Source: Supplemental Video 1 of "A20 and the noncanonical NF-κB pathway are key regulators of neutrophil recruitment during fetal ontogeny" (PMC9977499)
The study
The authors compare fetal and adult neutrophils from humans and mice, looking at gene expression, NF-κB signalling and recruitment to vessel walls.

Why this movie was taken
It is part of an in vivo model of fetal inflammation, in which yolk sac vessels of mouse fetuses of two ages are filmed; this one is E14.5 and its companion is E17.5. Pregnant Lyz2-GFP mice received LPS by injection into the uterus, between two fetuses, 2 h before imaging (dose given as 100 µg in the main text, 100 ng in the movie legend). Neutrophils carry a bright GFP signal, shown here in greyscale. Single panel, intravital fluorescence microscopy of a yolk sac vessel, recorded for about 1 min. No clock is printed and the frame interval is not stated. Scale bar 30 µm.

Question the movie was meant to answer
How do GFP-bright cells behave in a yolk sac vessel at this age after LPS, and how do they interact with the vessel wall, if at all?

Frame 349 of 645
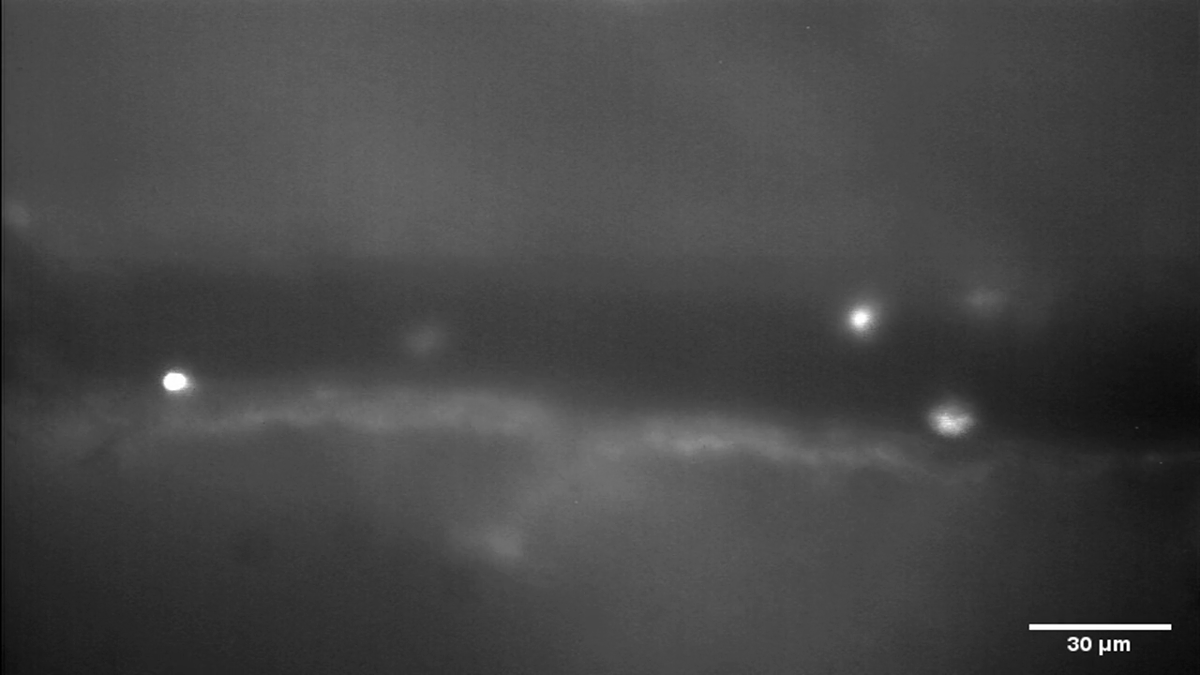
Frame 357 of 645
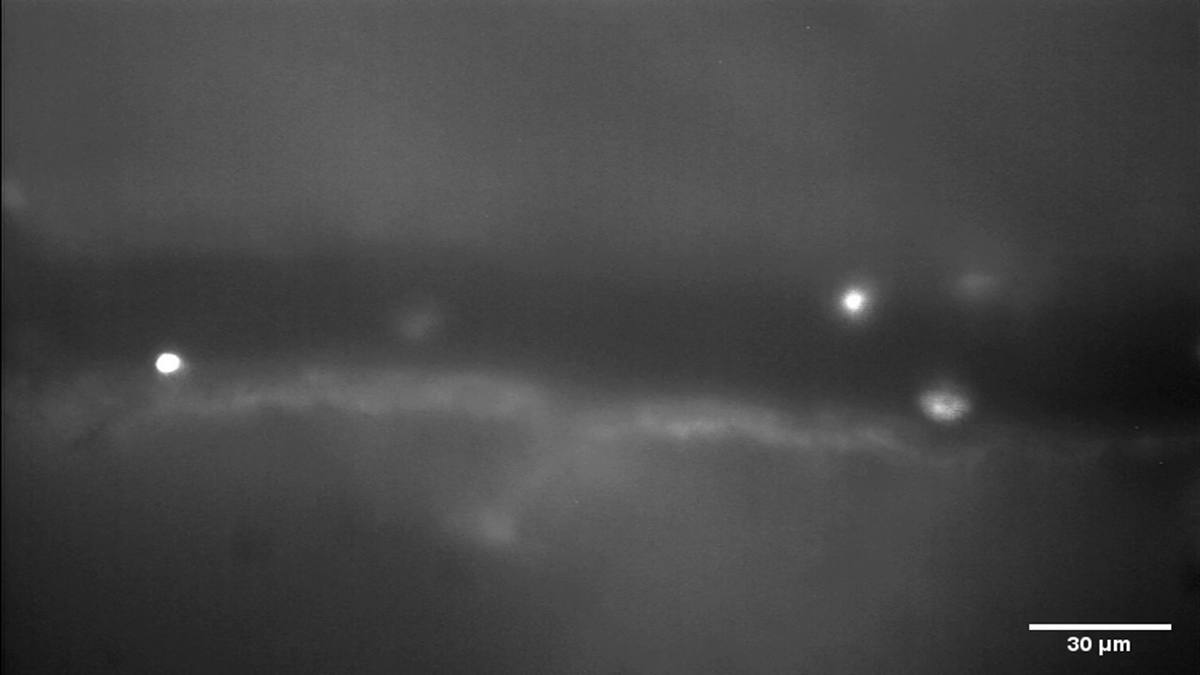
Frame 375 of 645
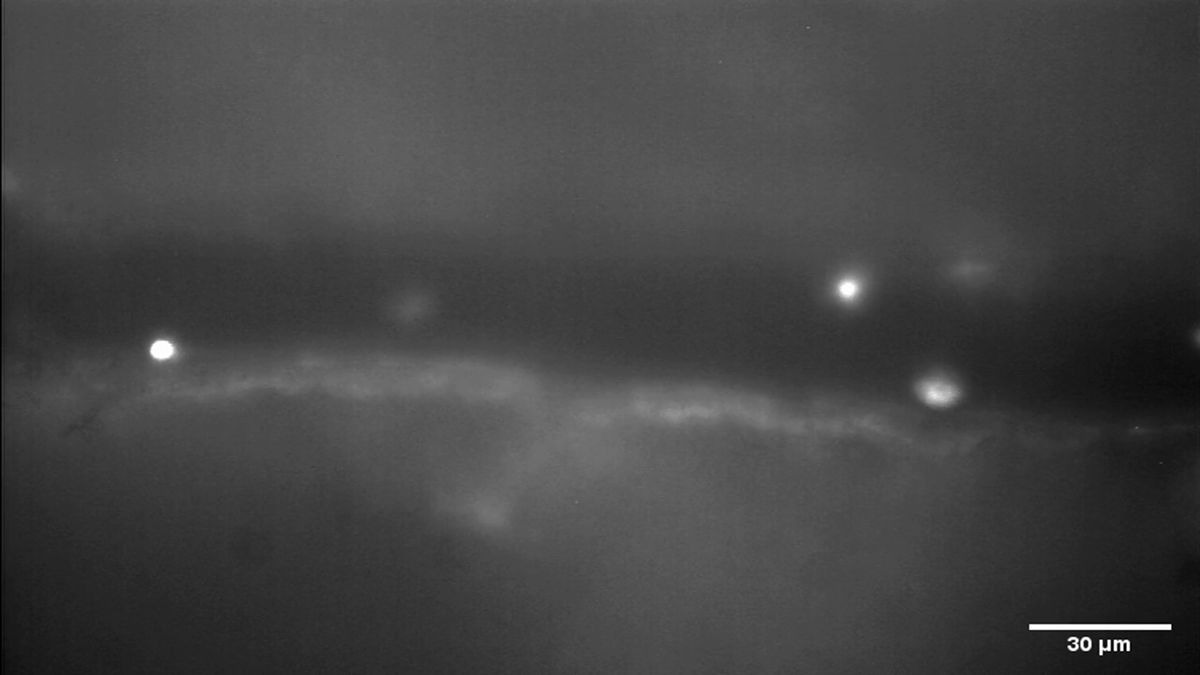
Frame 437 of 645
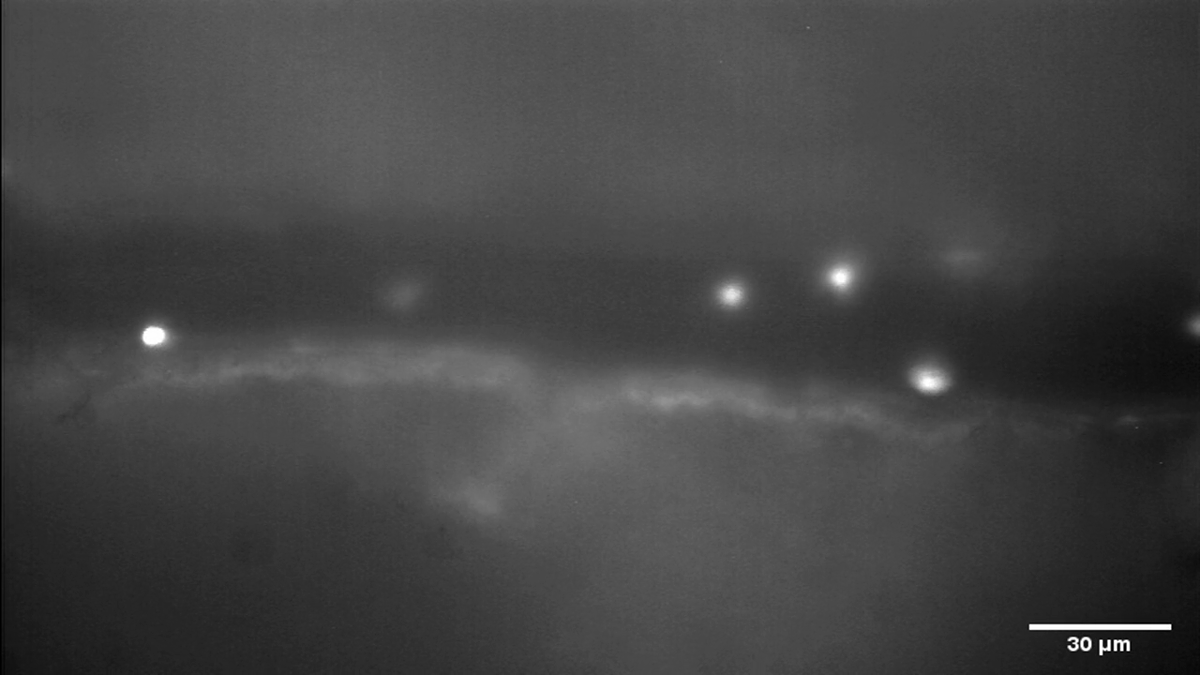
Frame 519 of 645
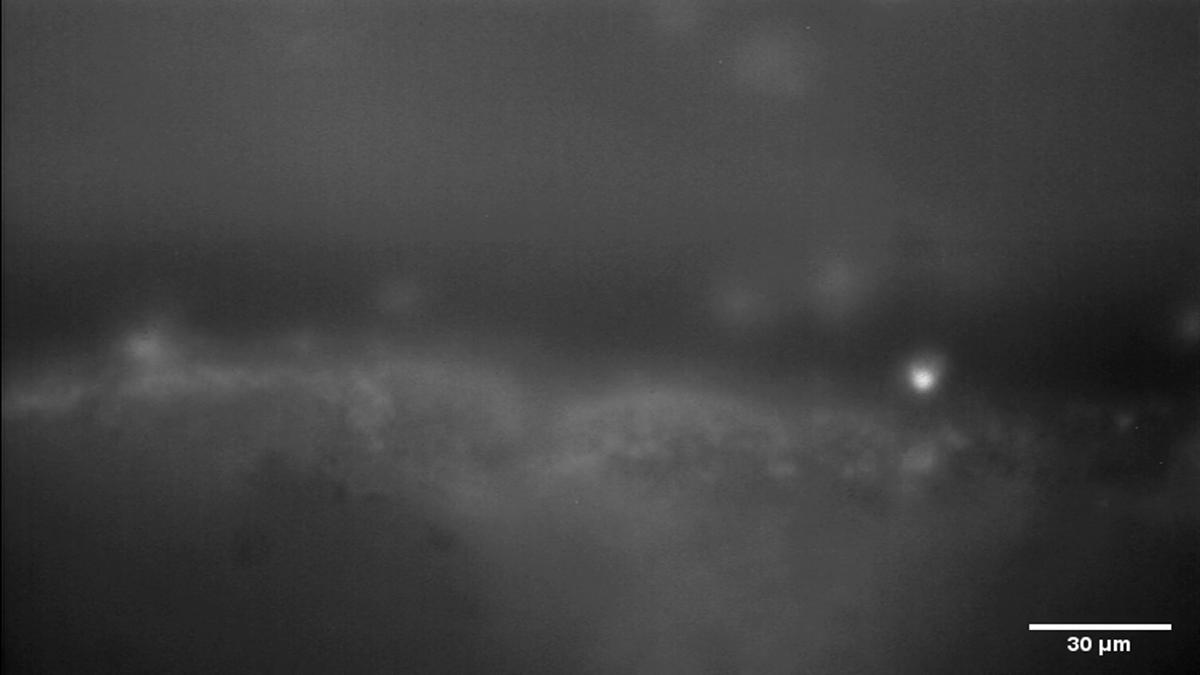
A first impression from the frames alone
The captured cell brakes like a first-order relaxation with a time constant near 1 s, not by stop-and-go rolling. Seen: a fast GFP-bright cell is replaced by a compact cell about 32 µm upstream of the older held cell. Its spacing then closes to about 26 µm (frame 424), 23 µm (437), 22.5 µm (442) and about 20 µm (460), and stays there to frame 645. Inference: with even timing, remaining distance falls roughly exponentially and speed is roughly proportional to the distance left. Known from adult neutrophils: selectin rolling is often jerky, chemokines can arrest cells within seconds, and membrane tethers can lengthen under load and slow a cell. A smooth glide over about 12 µm could therefore be one lengthening tether reaching its limit, or rolling over an increasingly adhesive patch. It is the only capture in the movie, and the link between traveller and stopped cell is itself inferred.

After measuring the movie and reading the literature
Caught fetal neutrophil glides, slows, then stops
One fast GFP-bright cell in an E14.5 mouse yolk sac vessel is caught within about 0.2 s, creeps on for about 12 µm while slowing in stages, and then stops for the rest of the movie; its slowing is not one smooth exponential, and 5 of 7 wall-interacting cells picked for tracking in the E17.5 movie also slowed while gliding.

First, what cannot be tested: the cause. There is one capture at E14.5, about five samples per second, no visible tether and no blocking experiment.

What is seen is a clear catch. A streak crosses at roughly 350 µm/s (frames 415, 417). At frame 419 a compact cell sits on its path with similar integrated light, while a brighter second streak passes through and leaves. The stopped cell is almost certainly the first traveller. Over 95% of its speed is lost within one decoded interval (0.19 s if 645 frames span 60 s), so the 'braking' described is only the last few per cent.

A glide of about 12 µm follows. Against two held cells, with static noise of 0.05 µm, speed falls from about 13 to about 2 µm/s in a second, stays near 2 µm/s for about two seconds, and ends sharply near frame 455. One exponential misfits (rms 0.33 µm, against 0.09 for decay plus creep), also without the defocused frames and in 200 of 200 noise trials. The reader's five points do suggest a constant near 1 s; the full track does not. The 'no stop-and-go' half holds at this sampling, apart from one hitch that coincides with defocus.

In the E17.5 movie I tracked seven interacting cells picked by eye. Five of seven slow while gliding 8–20 µm; two do not, one moving stop-and-go and one creeping before it leaves. Of the five, one is held and four leave abruptly. Against my reading, a time constant near 1 s recurs in three of these five and an exponential is acceptable in several; but B has 0.3 s, C 1.6 s, and A prefers two segments. There is no common law, though exponential-like slowing is not excluded for some cells.

The best explanation is ordinary capture, slowing rolling and arrest. Load-bearing tethers fit the glide length and the sudden releases: PMC4928115 measured a mean of 9.8 µm and jumps on breaking, and reviews and models let added tethers slow a cell. An increasingly adhesive patch with integrin arrest fits equally well. One tether relaxing to its limit is unlikely here, because the creep ends sharply.

The source paper plots adherent cells per area (Figure 3I–J) and adult cremaster rolling velocities (Supplemental Figure 3); its supplement, read in full, holds no yolk sac trajectories. Two likely prior papers could not be opened. What is left as new is one measured E14.5 capture-to-arrest track.

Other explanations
1. One first-order relaxation (single tether, or speed proportional to distance left). Against at E14.5: rms six times the noise, wrong late shape (200 of 200 noise trials). For: E17.5 B (tau 0.30 s) and D fit it acceptably, F and C prefer it to two segments; A prefers two segments (AICc -40 against -29). So it is not excluded as a description of some cells; about 5% for the E14.5 cell.

2. Rolling on an increasingly adhesive patch, then integrin/chemokine arrest: fits the creep and sharp stop as well as tethers; about 50%, not exclusive of tethers. No test possible here.

3. Stop-and-go averaged out: seen in E17.5 G (41, 3, 50, 3, 9, 80 µm/s) and partly C, so the method can find it; not seen in the E14.5 cell. About 10%.

4. Cell came into focus and was not the traveller: against, position on the streak's path, similar light, streak 1 has no exit while streak 2 does. About 3%.

5. Drift or focus: two held cells keep their spacing within 0.4 µm. Rejected for the glide, accepted for the hitch.

6. General fall in flow: other cells pass fast at f417–421 and f427–429. About 3%.

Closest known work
NEAREST OPENED: PMC4928115 (opened in part): mouse neutrophils on P-selectin; load-bearing tethers mean 9.8 µm, up to 30 µm, forward jump on each break. Same length scale and release; differs: flow chamber, tethers visible, no fetal vessel, no capture-to-arrest track in passages read.
PMC8230032 (opened in part): review; tether force rises with elongation rate, multiple tethers slow rolling.
PMC3656870 (opened in part): THP-1 monocytes by AFM; model in which more tethers slow a cell to arrest. Different cell and integrin.
PMC7858264 (opened in part): fetal imaging guide; rolling and adherent neutrophils in yolk sac vessels, increasing with age. Same preparation, no braking curve in passages read.
PMC3392659 (abstract only): capture, rolling, chemokine arrest.
NOT OPENABLE: PMC3713423, fetal yolk sac ontogeny, and PMC2185592, recalled as an early tether paper. Either may hold closer results.
LEFT AS NEW: one measured capture-to-arrest track at E14.5, and its comparison with E17.5 glides.

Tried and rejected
First tracking used wrong seeds and failed; redone. A common ~1 s exponential law was tested on E17.5 cells: the time constant recurs in A, D and F, but B is 0.3 s, C 1.6 s and the E14.5 cell misfits. A, B, C and F were retracked at full resolution with drift correction by a held cell (reference jitter 0.07–0.08 µm); A's preference for two segments held, F's did not. D was not retracked: half resolution, blended early with a neighbour. The f445–449 hitch as a tether-break microjump was rejected because of defocus. Apparent shifts at f539–549 are tracking failures. A capture rate from automatic streak detection was dropped: focus and stage shifts at f229–355 give many false detections and the list was cut off. AICc treats residuals as independent and overstates certainty; the rms difference does not depend on it.

